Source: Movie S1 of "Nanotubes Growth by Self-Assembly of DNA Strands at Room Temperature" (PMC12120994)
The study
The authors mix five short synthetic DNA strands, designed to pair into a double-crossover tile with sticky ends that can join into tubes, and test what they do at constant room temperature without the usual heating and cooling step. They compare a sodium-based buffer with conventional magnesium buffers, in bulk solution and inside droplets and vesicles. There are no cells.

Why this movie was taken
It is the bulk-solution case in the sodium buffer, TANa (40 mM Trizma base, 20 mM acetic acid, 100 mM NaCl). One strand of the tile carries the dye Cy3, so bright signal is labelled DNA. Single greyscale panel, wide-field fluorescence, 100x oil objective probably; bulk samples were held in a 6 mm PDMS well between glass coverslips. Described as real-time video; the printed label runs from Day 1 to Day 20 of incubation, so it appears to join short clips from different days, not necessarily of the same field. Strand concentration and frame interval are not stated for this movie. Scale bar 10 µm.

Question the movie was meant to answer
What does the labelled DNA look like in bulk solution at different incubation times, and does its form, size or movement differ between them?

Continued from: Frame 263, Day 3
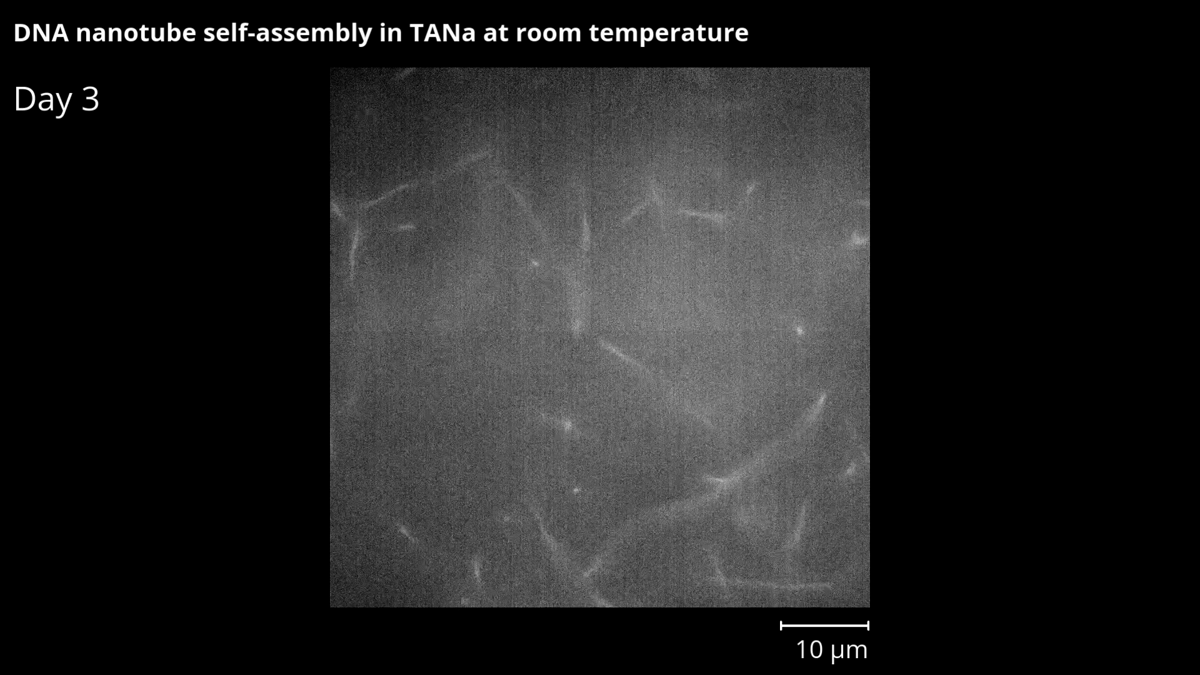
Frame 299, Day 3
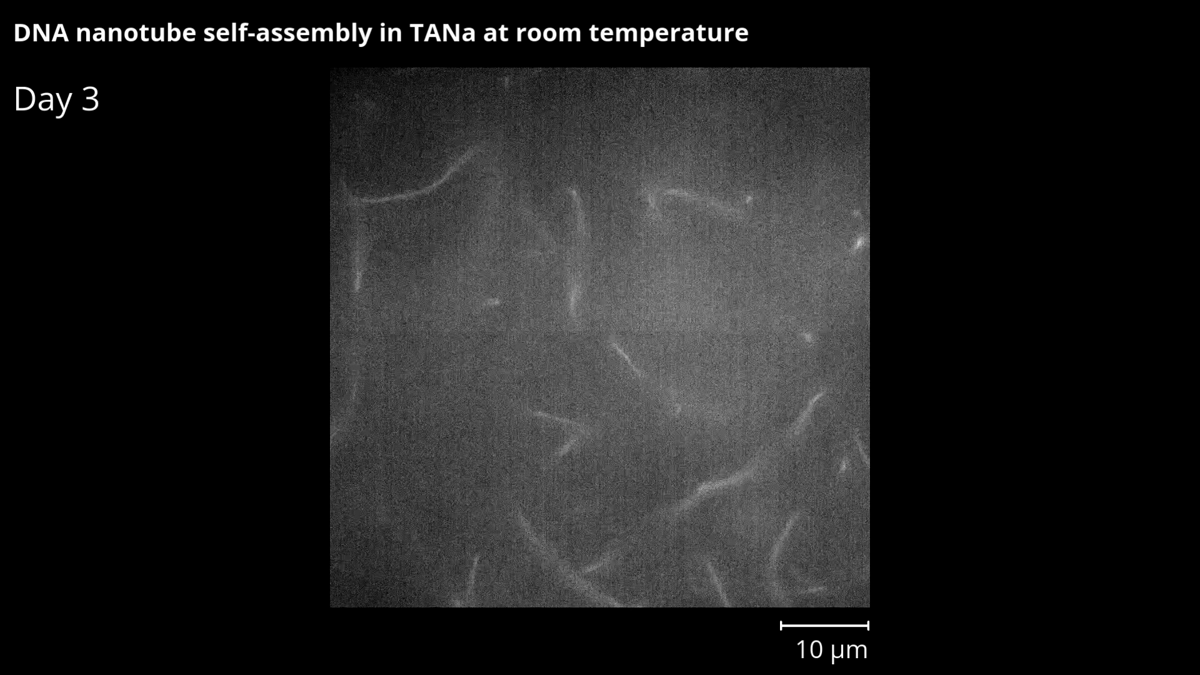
The tubes still flex and tumble without detectable growth, but several pieces that looked separate prove to move together. The clearest is near the centre, where a bright spot with a faint tail opens into a V with arms of roughly 6 and 4 µm. Its corner persists as one arm swings into view, so the spot was probably that arm seen end-on, attached through a kink or flexible joint. At upper right, a rod and its neighbouring stub now form one hooked path. At upper left, the 16 µm tube bends into an S while its left end stays beside an upright tube, so a junction is plausible.

The joint I suggested near the bottom loses support: the short arm remains as the rod fades, and the rod's remnant now meets a curved upright tube instead.

The long filament keeps both ends in place while part of its lower half blurs. The short tube stays beside its middle for much of the interval before becoming indistinct, making brief contact likelier but binding unproven.

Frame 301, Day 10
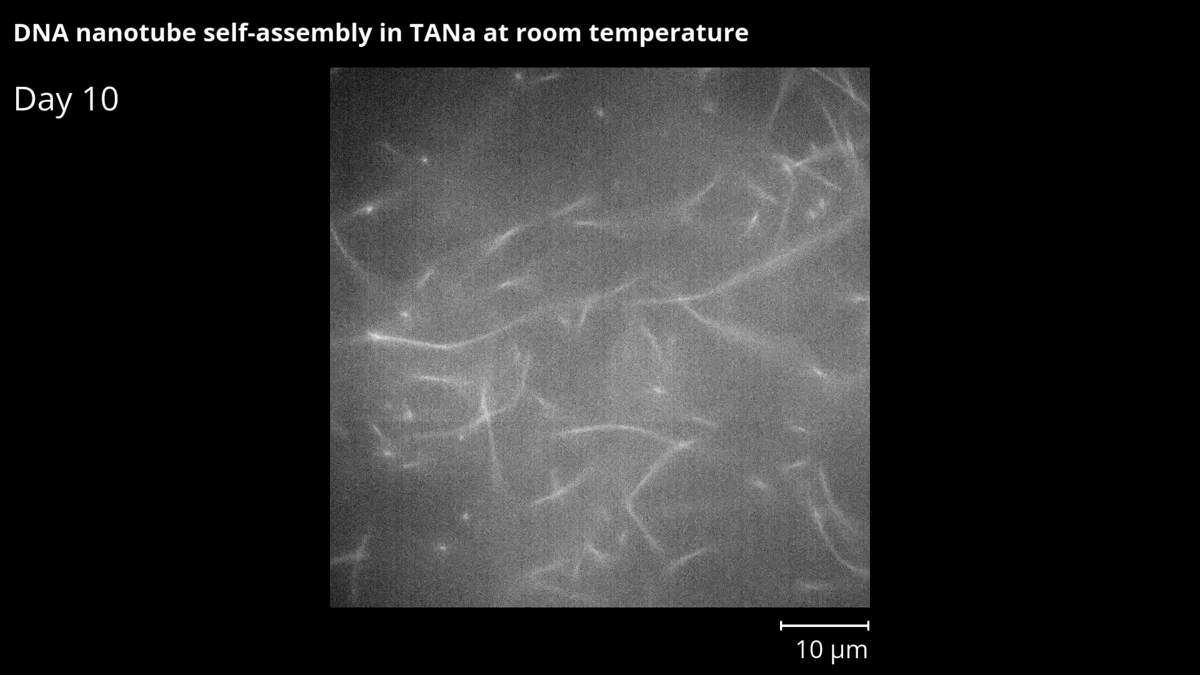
By Day 10 the tubes look both more numerous and longer, consistent with assembly continuing slowly for a week at room temperature. This is presumably another field, so only populations can be compared, and settling or choice of field could also raise the count.

A filament of about 32 µm runs in from the left and approaches another of roughly 27 µm leading toward the upper right; if they are continuous, the path nearly spans the 61 µm view. Lengths like these are reached more readily by end-to-end joining than by tile addition alone, since free tiles run down as tubes grow. Yet short rods and spots remain abundant, so joining is incomplete or new tubes still form.

Contacts are also commoner: an arm of about 20 µm meets the right-hand filament, many rods crowd together at upper right, and a path in the lower centre turns through sharp elbows. Stiff tubes rarely bend so tightly, so those elbows are probably defects or angled joints, but one frame cannot separate joints from crossings in depth.

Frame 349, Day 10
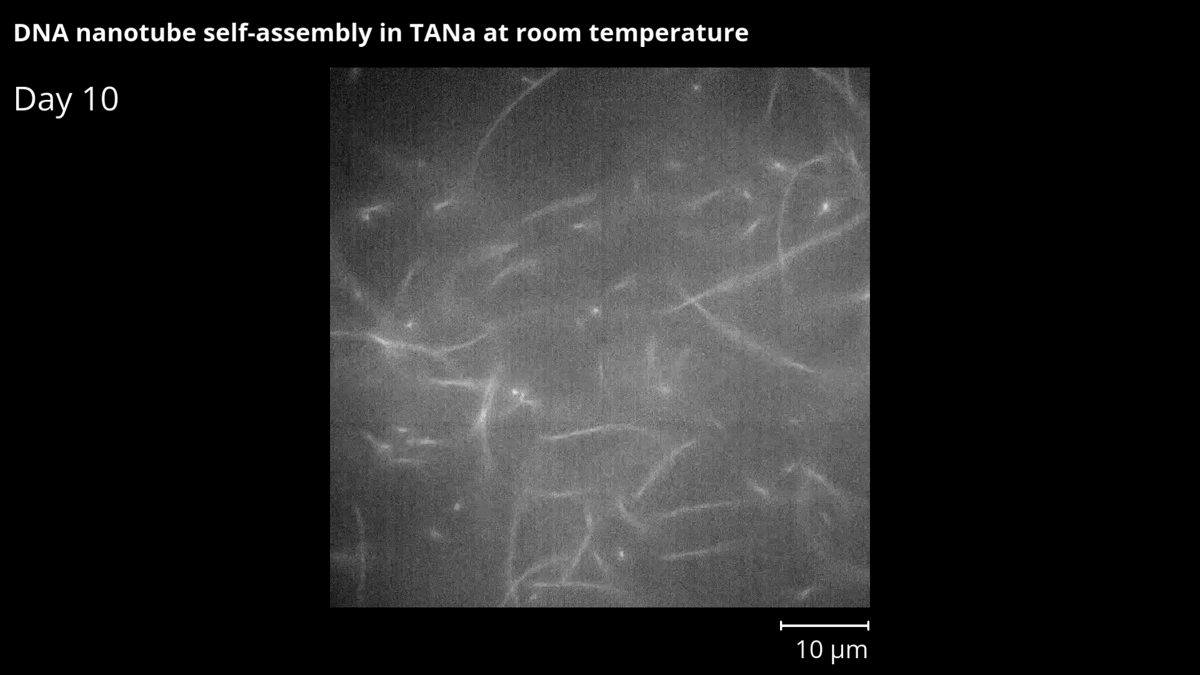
Thermal motion pulls apart several of the Day 10 paths that looked continuous, so many of them were separate tubes lying end to end or overlapping. The 32 µm filament on the left now reads as at least two tubes: a bright rod of roughly 10 µm swings away from a fainter, longer partner, then lines up with it again, and no continuous link to the right-hand filament remains. My near-field-spanning path is therefore doubtful, and with it the case for extensive end-to-end joining. The sharp elbows in the lower centre also come apart into separate rods, so they were more probably contacts or crossings than defects.

The right-hand filament and its arm of about 18 µm stay together throughout. They now cross as a narrow X near their ends, compatible with a flexible attachment or with overlap.

The upper-right crowd, by contrast, holds together at a hub: several rods keep converging on the same point while their outer parts swing and fade, which favours tubes joined or entangled there. One arm of the hub lengthens into view until it crosses the right-hand filament. A curved tube of about 16 µm gradually sharpens near the top edge, which fits movement in depth rather than growth. Tubes remain numerous, but the longest lengths were probably overestimated.

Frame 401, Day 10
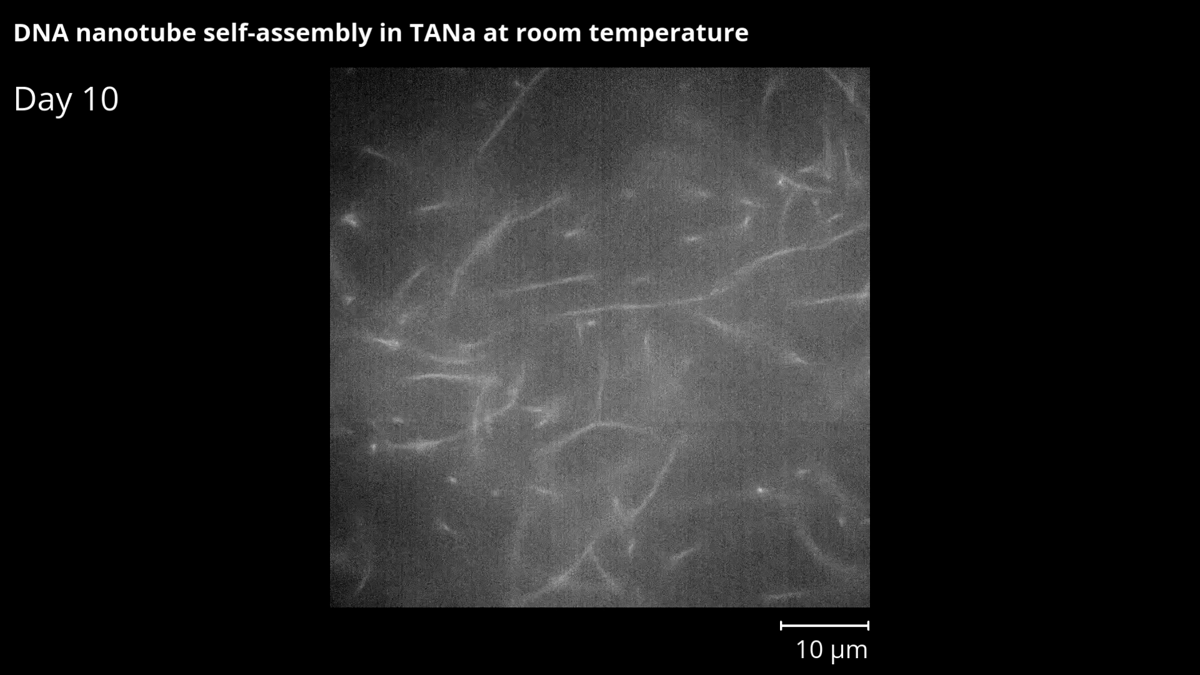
Thermal motion brings long tubes back into the focal plane, so Day 10 does contain them. The right-hand filament extends leftward step by step until it reads as one gently curved path of about 36 µm; I was too quick to say the longest lengths were overestimated. A hidden part tilting into focus explains this better than growth, though a second tube lining up end to end cannot be excluded.

Its arm no longer crosses it. The arm's sharp end draws back to as much as about 2 µm from the filament, leaving only faint haze between them. This weakens the case for a fixed side attachment: an arm tethered out of focus and a separate tube lying at another depth both fit.

Left of centre, a horizontal rod and an upright one keep a shared corner throughout, suggesting a flexible joint. Beside them, short pieces change neighbours and then line up as a curved path of about 21 µm. Because they moved separately first, this may be several tubes in a row rather than one coming into focus. The two-part filament above them fades in places as it leaves focus.

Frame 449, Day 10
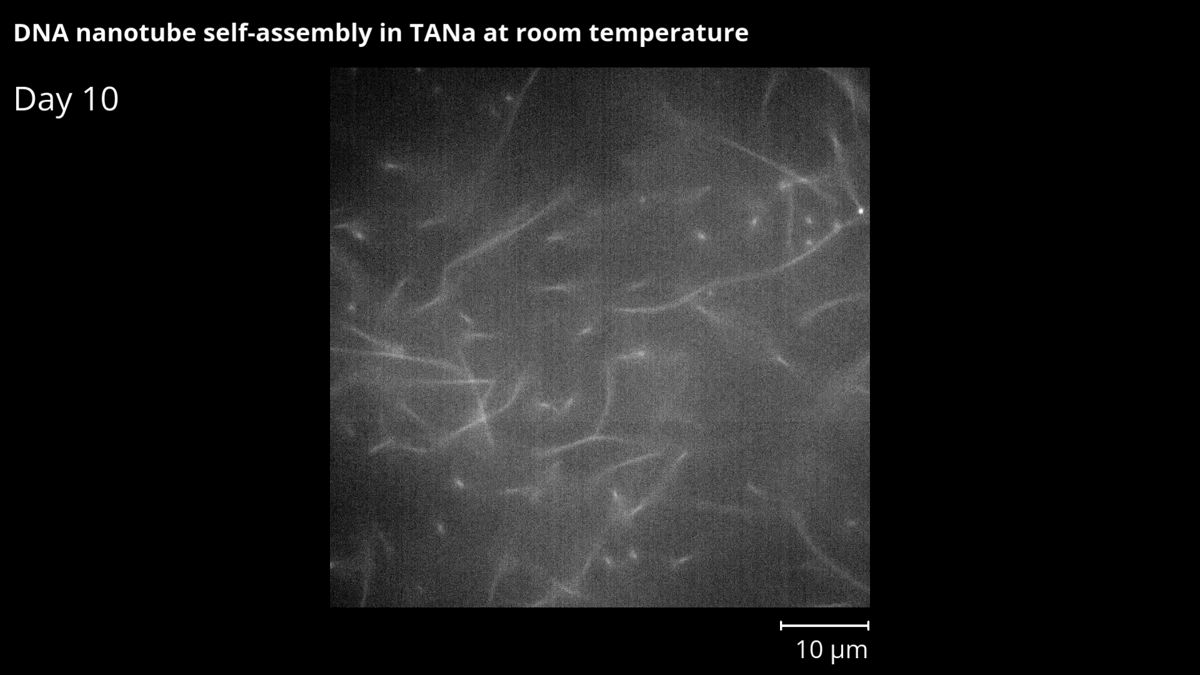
Thermal motion keeps rearranging the tube network, and the contacts now separate into lasting and passing ones. The right-hand filament's visible left end shortens gradually by about 6 µm, by tilting away or by losing an aligned neighbour. Its arm repeatedly approaches the same stretch of filament and draws back by about 1-1.5 µm. That return to one place is compatible with a loose tether, but the recurring gap leaves overlap of two tubes possible.

Left of centre, the shared corner survives as its angle narrows, supporting a flexible joint, and a tube entering from the left edge now meets this crowd. The 21 µm curved path comes apart into pieces that then partly realign, so it was probably more than one tube. Near the centre, the upright tube separates from the bowed one below and meets it again, which fits chance contact or overlap.

At upper right, a diagonal tube of about 20 µm emerges from blur and runs into the hub, where several tubes still converge. Movement in depth explains its appearance better than rapid growth, and shows again that long tubes are hidden in the Day 10 haze.

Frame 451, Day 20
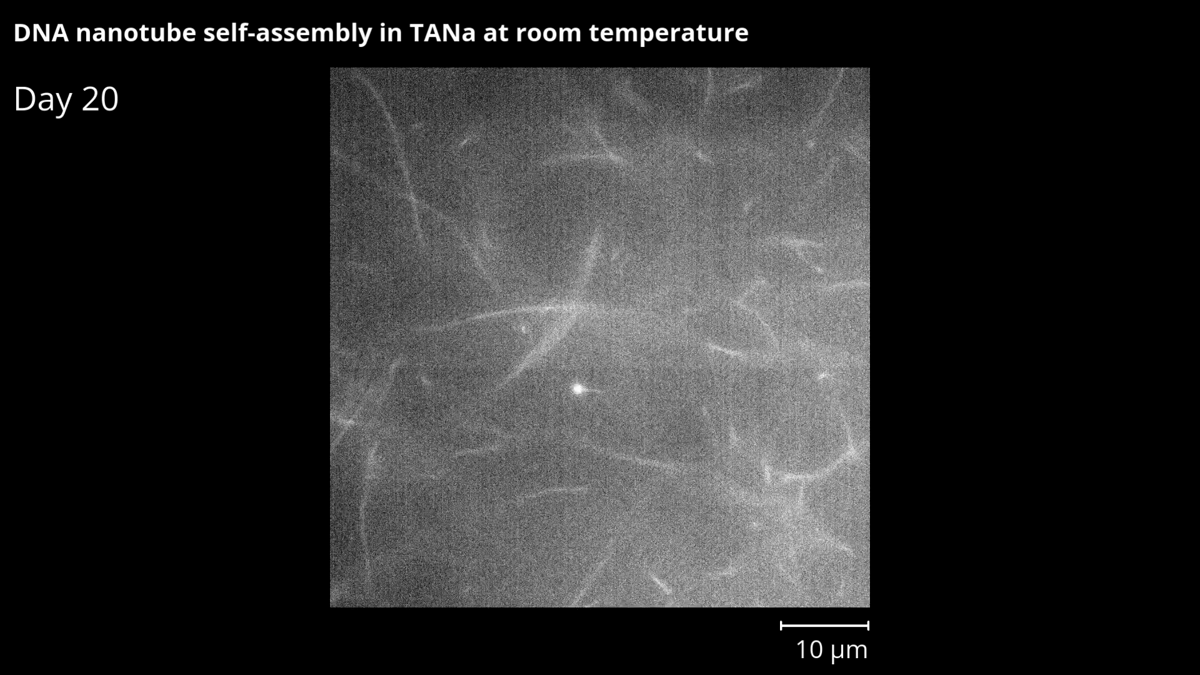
By Day 20 the lattice still exists as separate, gently curved tubes. Ten more days at room temperature in sodium have therefore neither dissolved them nor collapsed them into clumps. This is presumably another field. Several tubes show about 20 µm in focus: one curving down from the top left, one across the centre, and a blurred diagonal that crosses it. None clearly exceeds the 36 µm path of Day 10, so this frame gives no sign of further lengthening. That could mean growth has slowed as free tiles ran down, but tilted tubes hide their true length.

Compact spots and short rods look fewer than on Day 10, as expected if short tubes keep joining end to end, though the grainier, hazier image may hide faint ones. The brightest spot carries a tail of about 2 µm, so it is probably a tilted tube or an aggregate with a tube attached. At lower right, a bent path of about 16 µm meets short arms at its corner and along its length. These may be joints or crossings; motion should help separate them.

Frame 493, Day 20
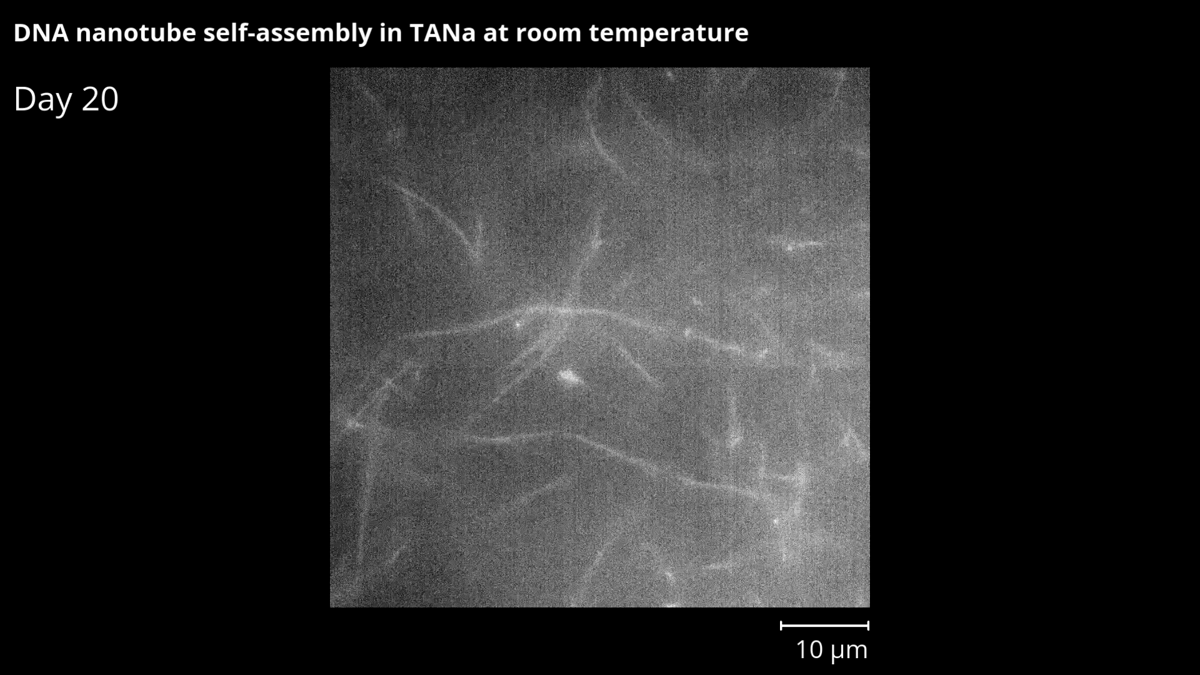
Thermal motion brings hidden long tubes into the focal plane, so I was too quick to see no sign of further lengthening at Day 20. The lower filament comes into view progressively as a smooth path of at least 37 µm, passing through a shallow S as it bends. The central one now spans about 41 µm, but its right end coincides with a short rod that was already there, so it may be two aligned tubes. Both slightly exceed the longest Day 10 path, which allows slow end-to-end joining but cannot establish it.

The diagonal that crosses the central filament resolves into nearly parallel strands below the crossing, and the crossing persists as everything flexes, favouring a bundle or joined node. At lower right, the bent path loses its right-hand arc while its short arms rearrange but stay clustered around the lower filament's end. Some are probably attached or entangled. The brightest spot elongates and dims, as a tumbling aggregate or tilted tube would.

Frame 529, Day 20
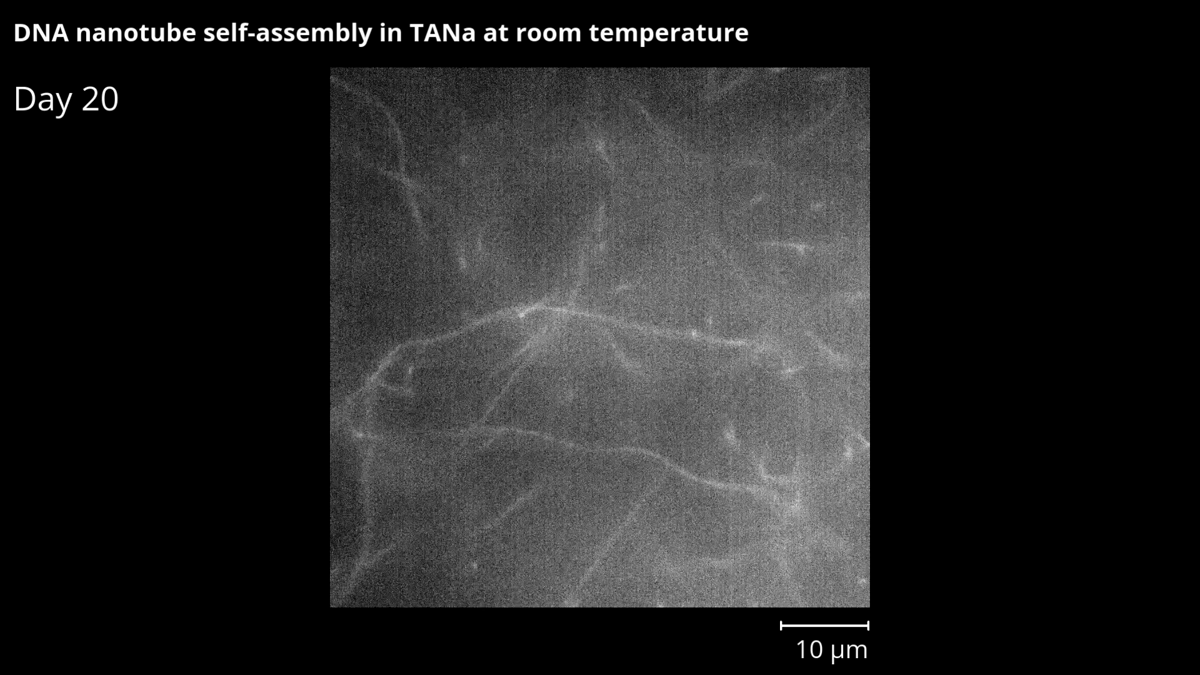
Thermal bending brings more of the Day 20 tubes into focus and shows them to be longer than they looked. The central filament's left part sharpens into a path that turns down toward the left-edge cluster, giving about 54 µm in all. The short rod at its right stays in line throughout, so the two are more likely joined end to end than aligned by chance. The lower filament, now in a shallow S, reaches the same cluster through a faint stretch, about 50 µm if continuous. Both exceed the Day 10 lengths, strengthening the case for slow end-to-end joining.

The cluster, the central crossing and the short arms at the lower filament's right end all persist as the tubes flex, suggesting joints or entanglement in a loose network. A diagonal tube sharpens below and now seems to touch the lower filament; this could be overlap.

The brightest object shrinks to an intense point, blurs and vanishes, as a small aggregate or a tilted tube leaving focus would; dissolution is unlikely this fast.

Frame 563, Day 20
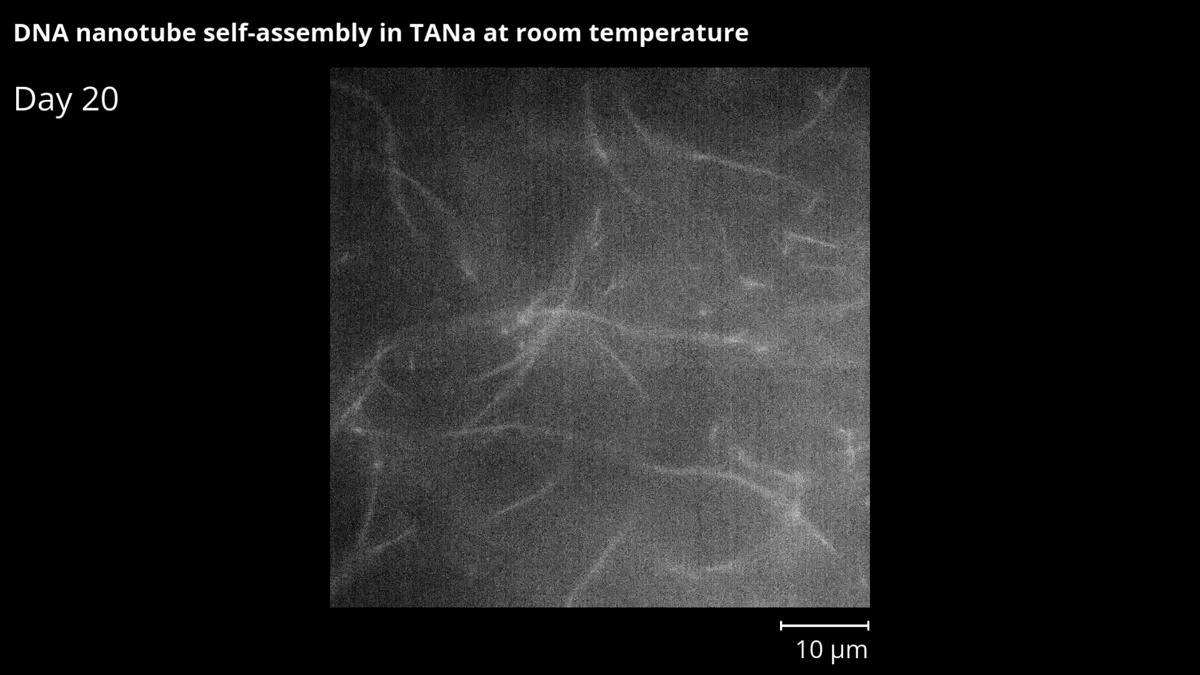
Thermal bending now shows that the cluster at the lower filament's right is a node within the network rather than the filament's end, as I had assumed. A tail of about 6-7 µm comes into view beyond it and stays in line as the filament bends, while the short arms rearrange but remain at the node. The tail may be the same tube continuing or another joined there; movement into focus explains its appearance better than growth.

The central crossing also holds while the filament's left part fades, and several strands now fan out from it, favouring a joint or entanglement of several tubes over chance overlap. The rod at the right stays in line although the stretch between dims and partly returns, so the long path remains plausible. The lower filament's middle fades too, leaving its 50 µm continuity uncertain.

At upper left, a second arm of about 15 µm resolves from a persistent crossing, and a path of roughly 24 µm sharpens at upper right, adding to the evidence for abundant long tubes.

